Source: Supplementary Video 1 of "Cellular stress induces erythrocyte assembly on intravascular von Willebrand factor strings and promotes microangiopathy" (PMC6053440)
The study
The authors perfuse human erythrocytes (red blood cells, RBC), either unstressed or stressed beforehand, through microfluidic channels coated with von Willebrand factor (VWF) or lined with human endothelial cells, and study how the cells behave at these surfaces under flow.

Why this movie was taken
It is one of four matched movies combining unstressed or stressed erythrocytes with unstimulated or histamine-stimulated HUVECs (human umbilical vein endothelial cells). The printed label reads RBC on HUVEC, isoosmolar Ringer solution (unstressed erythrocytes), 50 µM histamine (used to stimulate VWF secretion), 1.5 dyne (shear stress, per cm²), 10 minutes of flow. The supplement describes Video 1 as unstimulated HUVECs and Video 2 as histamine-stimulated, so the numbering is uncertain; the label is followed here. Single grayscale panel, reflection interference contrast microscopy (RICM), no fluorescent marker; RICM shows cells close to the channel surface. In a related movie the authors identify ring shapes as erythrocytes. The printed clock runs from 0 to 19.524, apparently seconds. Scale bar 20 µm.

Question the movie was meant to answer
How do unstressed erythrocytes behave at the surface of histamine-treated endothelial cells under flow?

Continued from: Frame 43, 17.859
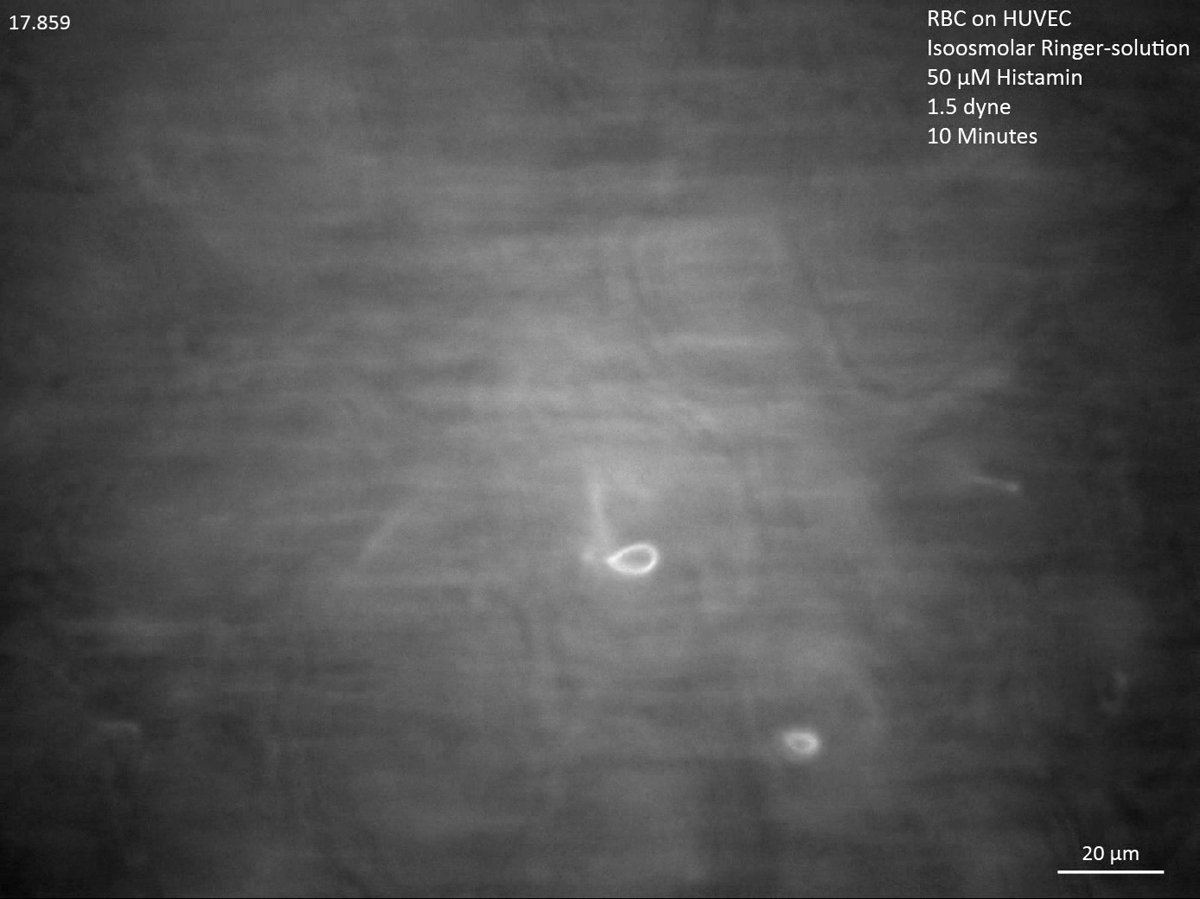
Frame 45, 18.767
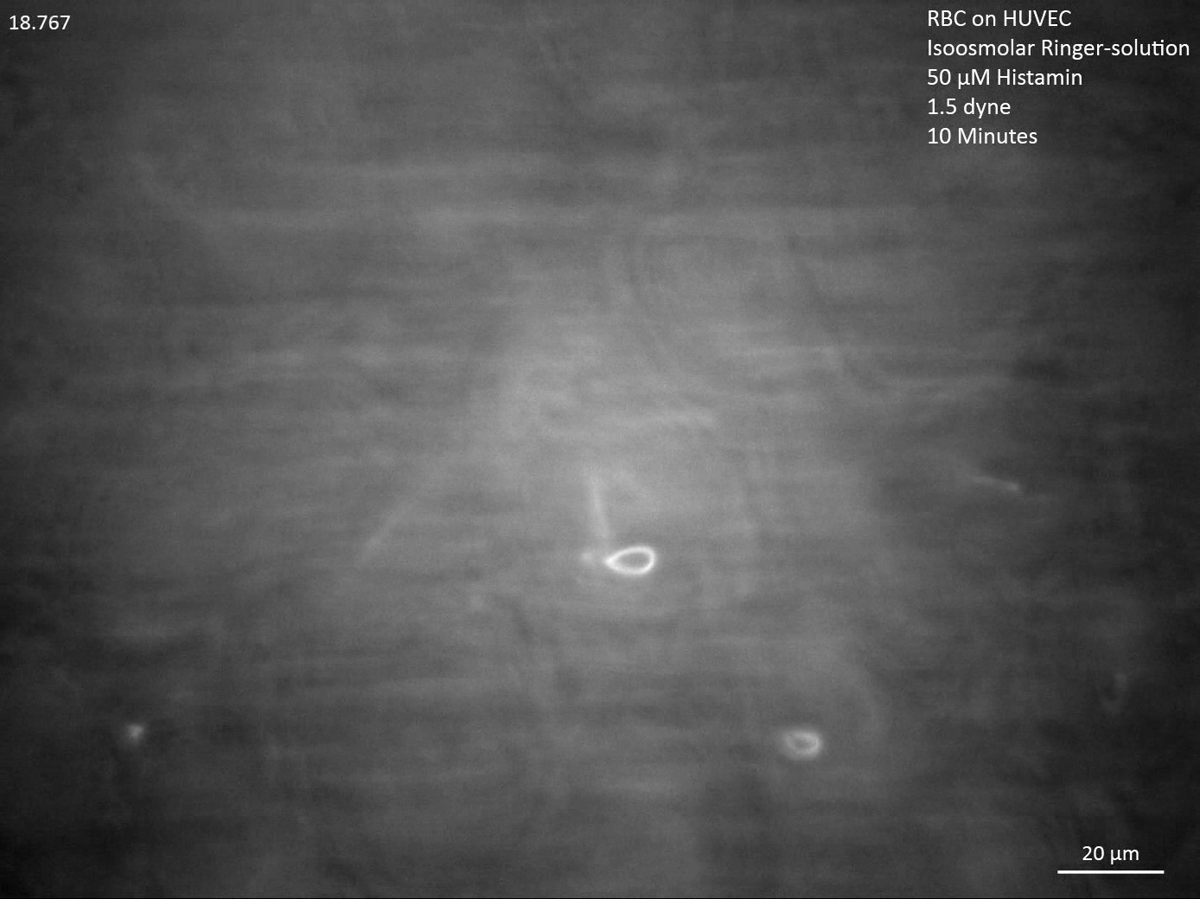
The layer probably gains a second newcomer, upstream, near the inflow side. A small bright body about 3 µm across is present by clock 18.313 and holds its place to within about a micrometre at 18.767, where a free cell would have left the field. It sits at the downstream end of the faint streak seen at 17.859, so that streak, which I said was no evidence of capture, was probably this same body arriving or first touching down.

It shows no ring. It may be an erythrocyte of which only a small part, a contact patch or its crest, reaches the present optical plane. A cell fragment or other small particle remains possible.

The first newcomer stays within about half a micrometre, so its pause after the slip has now lasted well over a second. The central erythrocyte also holds, with only slight sway about its upstream point. Capture thus continues alongside the earlier losses, though too few events are seen to compare rates.

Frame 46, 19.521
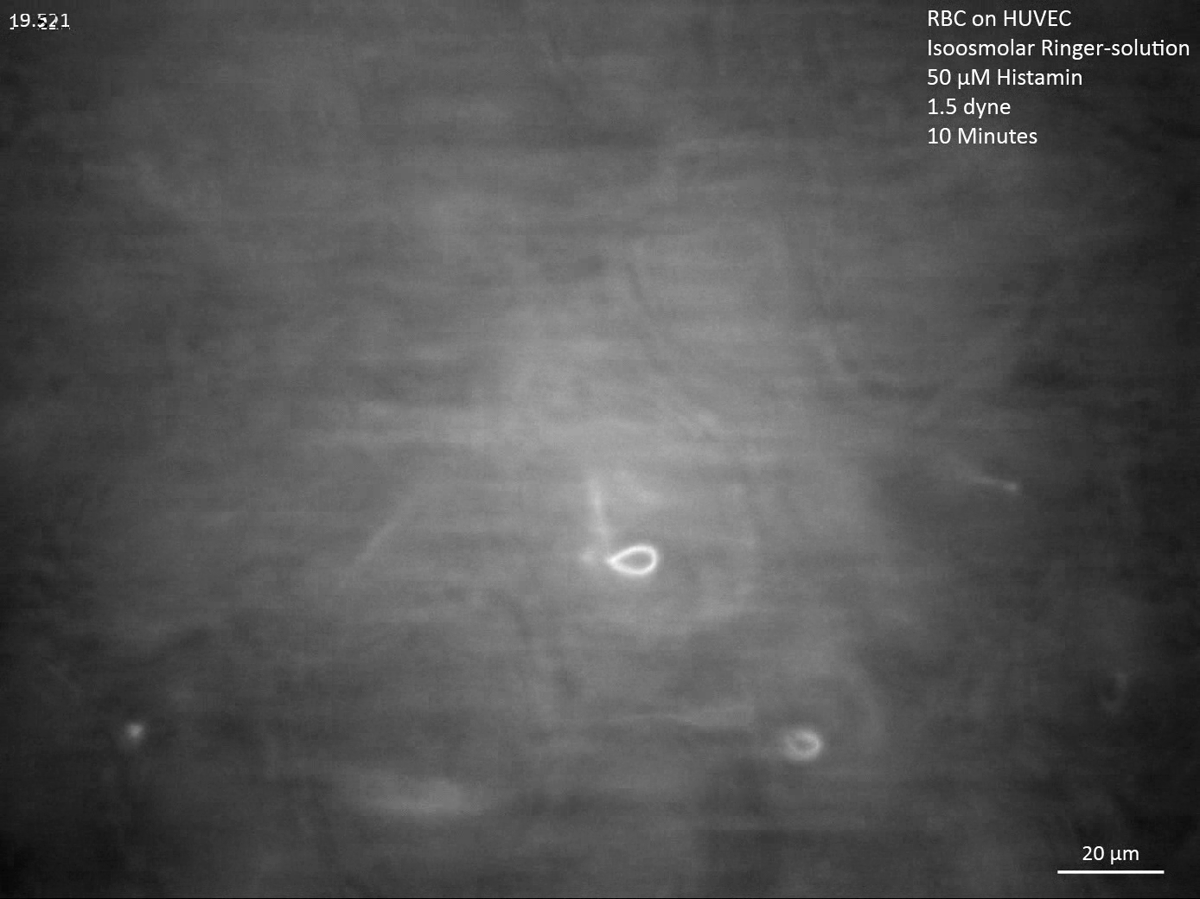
No erythrocyte is captured or lost in this last half second, and every contact present at 18.767 holds. The clock digits are overprinted, but the regular steps of the clock put this frame near 19.22. The central erythrocyte's point stays within about half a micrometre while its downstream end becomes slightly fuller and swings a little across the flow, again sway rather than creep. The first newcomer also stays put, its small ring slightly more open, so its pause has now lasted about two seconds. The small upstream body keeps its place too, which strengthens the case for attachment, but it still shows no ring and may not be an erythrocyte. A broad blur low over the layer, elongated along the flow, is probably a free cell passing out of focus, and a fainter streak just upstream of the first newcomer is probably another.

Over the whole movie, a few unstressed erythrocytes bind this layer reversibly: the central one holds throughout, two are lost abruptly and one slips, while others probably pass uncaptured. Whether VWF or histamine is responsible needs the matched movies or VWF labelling or blocking.

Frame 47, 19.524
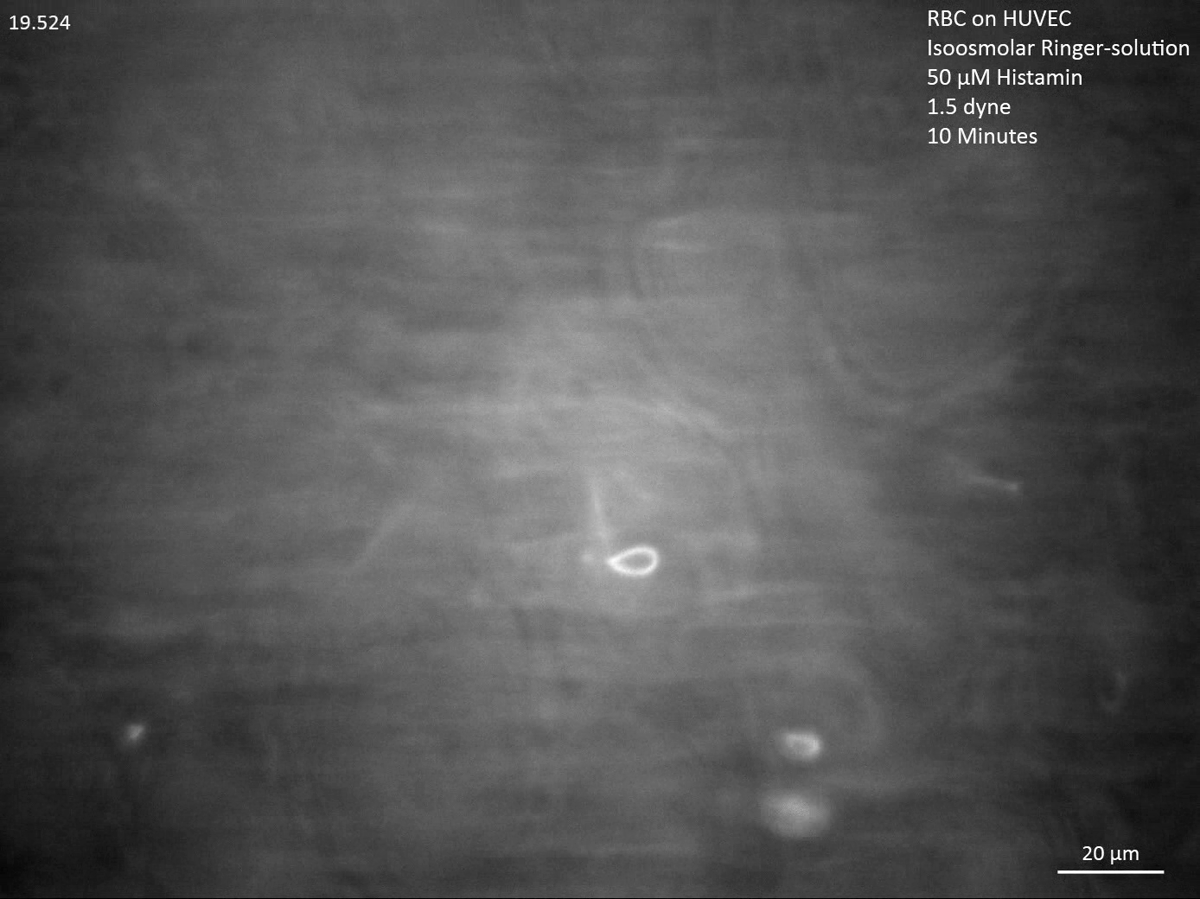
The attached cells hold to the end, with no clear capture or loss. The central erythrocyte's point and the small upstream body keep their places. The first newcomer also stays within about half a micrometre, while its ring closes into a more solid body again, as at 16.648 and 17.404, which fits reversible tilt or height change rather than a slip.

A second, blurred body about 11 µm long now lies beside the newcomer, where none was before. It is probably the elongated blur seen upstream in the previous frame, having moved about 70 µm along the flow. The previous clock was overprinted, and the regular clock steps make this interval about 0.3 s, so the body travelled at roughly 230 µm/s, close to the passing cell at 06.811 to 07.265. Its compact shape could mean slowing near the endothelium, but in the matched movie labelled without histamine a passing body also looked compact in one frame and had moved about 40 µm by the next. The final frame therefore cannot distinguish touchdown from passage, so this should not be counted as a capture.

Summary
Flowing erythrocytes meet an endothelial layer that holds only a few of them, each kept in place while its bonds withstand fluid drag. Three were arrested at the start (the central one was identified as a cell only later), as teardrops narrowing upstream, as expected of a soft body pinned at a small site. One was lost between 01.362 and 01.816 and a second between 13.167 and 13.621, both without visible sliding, so their last bonds probably failed abruptly. An oval near the right margin never showed the roughly 0.1 µm wobble of the bound cells and later narrowed to a line with the focus, so it is more likely part of the endothelium.

A newcomer appeared by 12.410, slid about 2.5 µm, paused and slipped about 2.5 µm more between 16.648 and 17.102, then held, which suggests bonds breaking and re-forming or a tether tightening. The central erythrocyte stayed arrested throughout, swaying about a nearly fixed point. Between about 11.5 and 13.6 the focus shifted, probably away from the endothelium, so shape changes then are partly optical. A small body, perhaps an erythrocyte, attached upstream by 18.313. Blurred bodies, two of them followed at roughly 230 to 270 µm/s, were probably free cells passing uncaptured.

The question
The movie answers partly. Unstressed erythrocytes can attach to endothelium labelled as histamine-treated at 1.5 dyne/cm², but few do so in this field, and their grip varies. Arrest is clear in the central cell at 00.000, 05.600, 12.864, 17.102 and 19.524. Loss shows in the missing downstream teardrop at 05.600 and the missing lower teardrop at 17.102; capture and slipping show in the newcomer at 12.864 and 17.102. The blurred body at 19.524 cannot be called a capture.

Whether histamine increases adhesion, or VWF carries it, is not answered. In the matched movie labelled without histamine, two unstressed erythrocytes also arrested, for about 3 s and at least 2 s, before leaving, so brief arrest does not need histamine. The longer holds here, over 13 s and 19 s, come from two cells in one field. The printed labels and the supplement's numbering also disagree for these two movies, and VWF is unlabelled. In other work at about half this shear, untreated erythrocytes did not adhere to HUVECs with or without histamine, whereas calcium-loaded ones bound through VWF (PMC5332109). Rare or short contacts like these may not register in such counts.

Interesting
1. *Possible adhesive hotspot.* While paused before its slip, the newcomer's upstream end lay within about 1 µm of the first lost cell's point along the flow (compare 00.000 with 14.075). The endothelium may have a sticky patch there, or the same cell may have stayed tethered out of view. Low to moderate confidence. Test: map captures over many minutes with labelled VWF and continuous, height-resolved imaging.

2. *Stop-and-go slipping.* The newcomer's movement suggests few, re-forming bonds or an extending tether, while the central cell has a firmer grip. Confident of the movement, not its mechanism. Test: fast imaging with a membrane dye at stepped shear, with and without VWF-blocking antibody.

3. *Strand beside the central cell.* It stays straight and steep across the flow while the cell sways, more like an endothelial edge or fibre than a loose VWF string; a string fixed at both ends remains possible. Moderate confidence. Test: stain VWF and endothelial junctions, reverse the flow, or add ADAMTS13 to cut VWF.

